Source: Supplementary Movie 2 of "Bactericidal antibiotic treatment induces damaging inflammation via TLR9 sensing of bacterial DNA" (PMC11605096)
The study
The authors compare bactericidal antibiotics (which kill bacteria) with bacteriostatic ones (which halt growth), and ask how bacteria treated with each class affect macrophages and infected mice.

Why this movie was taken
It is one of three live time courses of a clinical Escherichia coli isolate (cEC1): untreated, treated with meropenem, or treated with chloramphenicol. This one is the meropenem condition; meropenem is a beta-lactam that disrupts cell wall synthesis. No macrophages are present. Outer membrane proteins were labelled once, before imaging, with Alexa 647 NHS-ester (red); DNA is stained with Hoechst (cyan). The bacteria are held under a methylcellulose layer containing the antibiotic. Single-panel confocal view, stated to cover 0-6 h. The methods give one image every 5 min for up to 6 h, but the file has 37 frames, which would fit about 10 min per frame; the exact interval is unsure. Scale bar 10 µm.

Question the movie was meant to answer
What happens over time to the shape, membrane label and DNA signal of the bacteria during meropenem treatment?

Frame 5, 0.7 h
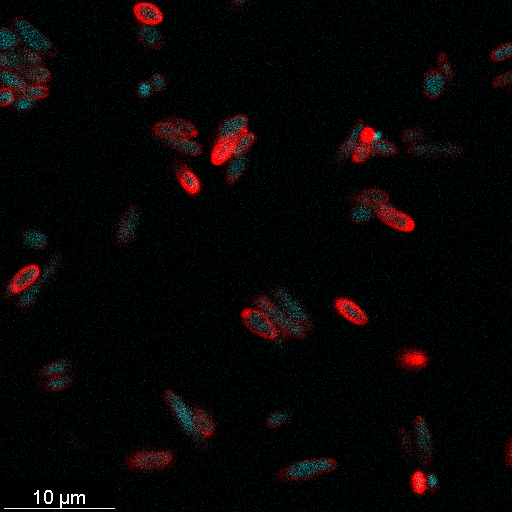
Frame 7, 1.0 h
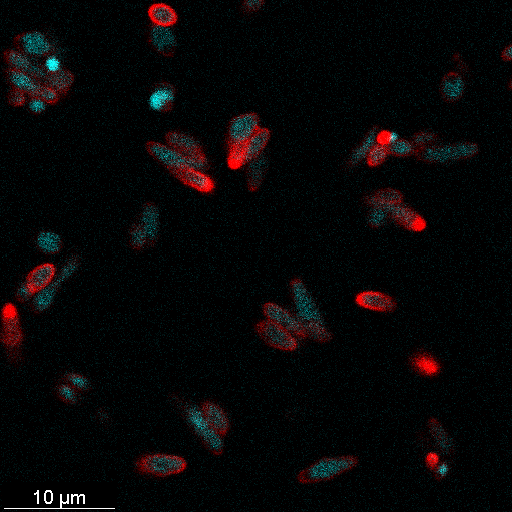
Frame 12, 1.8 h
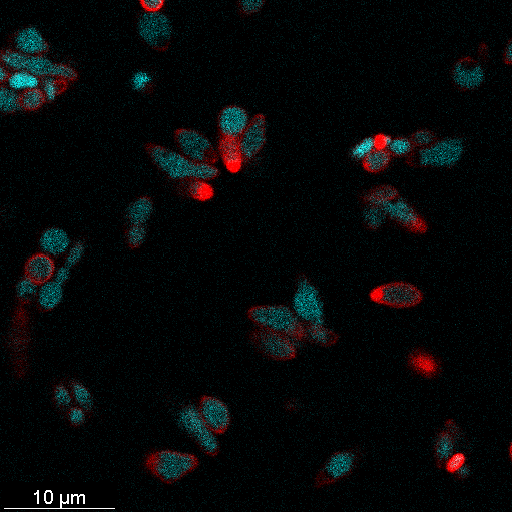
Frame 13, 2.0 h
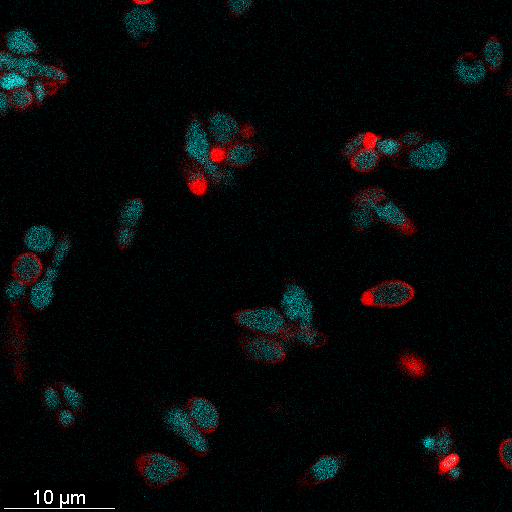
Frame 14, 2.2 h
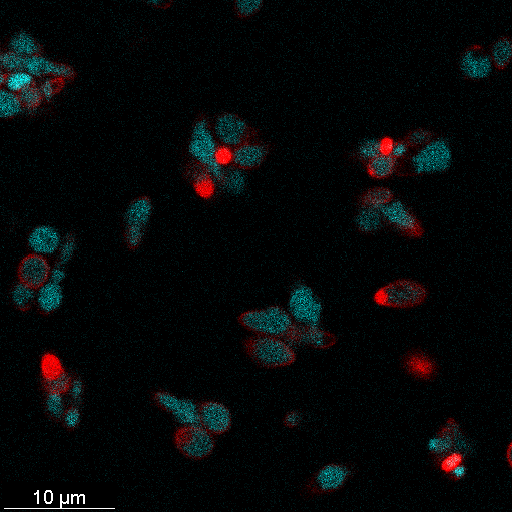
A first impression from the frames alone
Separate bacteria come together and merge into rounded clusters during treatment. Seen: between 0.3 and 0.7 h the central pair moves several µm and docks with the dim pair beside it, while other rods nearby stay put. Around 2.0 h the oblique cells and the brightest rod's cells become one rosette. Around 3.2 h the two upper-right groups close up into one rounded mass. The notes treated these as separate rotations or rearrangements, but together they look like repeated, apparently irreversible coalescence. Inference: swollen envelopes or released DNA may be sticky. The methylcellulose polymer could also push cells together by depletion attraction, or residual motility could bring them into contact. Clustering would change the target a macrophage meets and would also explain much of the rolling that hides cell fates.

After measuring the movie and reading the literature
Neighbouring bacteria snap together, with or without antibiotic
Neighbouring bacteria under a methylcellulose layer sometimes jump into tight clumps, and because this was seen in three groups treated with a killing antibiotic, two untreated groups and one pair treated with a growth-halting drug, killing is not required, although it may make the jumps more frequent.

The cause cannot be settled here: no movie varies the polymer, digests DNA or removes motility. What can be settled is whether the joining is real and whether killing is needed.

It is real. All three named meropenem groups collapse abruptly after removal of stage drift: spans fall from 10.6 to 6.8, 11.2 to 8.5 and 12.1 to 10.6 µm in one frame each, at four thresholds, against a typical motion of 0.2 µm. Part of the shrinkage in the first two is cells stacking or leaving the focal plane, since visible area falls by a fifth. The central group splays again, so 'irreversible' is too strong: there are 3 strict splits against 9 merges.

Killing is not required. Two untreated groups compact in the same way (outlines 54.5 to 26.7 and 34.5 to 15.6 µm²), and in chloramphenicol a rod swings flush along its neighbour, the pair's span falling from 7.8 to 4.8 µm. This rests on two untreated events and one chloramphenicol event chosen by eye. The first untreated one may be early settling, and the chloramphenicol one coincides with a large stage step.

An unselected scan gives abrupt compactions against expansions of 8 to 2 in meropenem, 1 to 0 untreated and 2 to 1 in chloramphenicol. Closing up is commoner than opening out, and meropenem has more events per group-step (8/278 against 3/417). That counts against a strict 'no drug effect'. The scan finds only half of the known events, though, and there is one field per drug. Meropenem also offers more close neighbours: merges per near pair-frame were 9/84, against 1/11 untreated. A drug effect on frequency is open; an effect on stickiness is not shown.

In most measured events neighbours were within about a micrometre, or touching, just beforehand, and intact rods tended to end flank to flank. Attraction by a non-adsorbing polymer predicts this, and the overlay is 2% methylcellulose. Depletion clumping of bacteria is established with other polymers. That it acts here is inference, at about 55%; many near pairs never join. DNA may help to hold the late masses: the source notes clustering with external DNA in fixed cells, and lysis-released DNA aggregates E. coli at low beta-lactam dose. The Hoechst-ring test did not discriminate: no halo at the first meropenem event, slight rings at the others, and one in chloramphenicol.

The paper does not report the live joining or its presence in controls. The useful message is a caution: clusters in this overlay alone are not evidence of cidal treatment.

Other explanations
1. Released DNA or sticky damaged envelopes. For: paper notes clustering with external DNA; beta-lactam lysis aggregates E. coli through DNA (PMC11427687); more events in meropenem; slightly raised Hoechst around B and C (3.24 vs 2.75 ± 0.14; 2.71 vs 2.43 ± 0.10). Against: events without killing; no halo at A (3.03 vs 2.93 ± 0.12); the chloramphenicol event has a raised ring too (5.99 vs 5.07 ± 0.20), so the ring test does not discriminate, and faint DNA strands would be missed. 20% as main cause, 40% as a contributor in late meropenem masses.
2. Polar adhesion and growth tension released suddenly (PMC5856753): fits untreated; fits chloramphenicol poorly, where total segmented area stays flat. 15%.
3. Residual motility: not tested; neighbours stay still and movements are single jumps. 5%.
4. Stage jumps, flow or focus: whole-field drift removed. Stage steps were large at B (10.0 px) and the chloramphenicol event (10.0 px) but small at A (2.2) and C (4.0), against medians of 2.7-4.1, so a stage-jolt trigger is not excluded for two events. Focus loss explains part of the area drop. 5% as full explanation.
5. Plain swelling into contact: explains some strict merges, not the span decreases.

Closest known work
Nearest: PMC9243289 (opened, passages): inert-polymer depletion aggregation of bacteria, mainly Pseudomonas, with E. coli among the strains; arrangement follows cell shape and segregation persists with killed cells. Same: polymer-rich medium, tight packing. Differs: PEG, suspended, no antibiotic time lapse. PMC11427687 (opened, passages): low-dose mecillinam or aztreonam lysis aggregates E. coli through extracellular DNA, dispersed by DNase; differs in shaken culture and sub-inhibitory dose. PMC5856753 (opened, passages): polar adhesion and tension drive rearrangement of growing E. coli under agarose. PMC11605096 (source): clustering with DNA in fixed cells. Left as new: only that such jumps occur live in this methylcellulose overlay in drug and control movies alike.

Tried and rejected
The first overlap counter counted threshold flicker and missed visible events. The strict counter missed joins of already-touching objects. The unselected compaction/expansion scan recovered 3 of 6 known events. Hoechst-halo test did not separate conditions. Drift alone was rejected by registration. Movie-wide count and size trends are confounded by growth, swelling and focus.

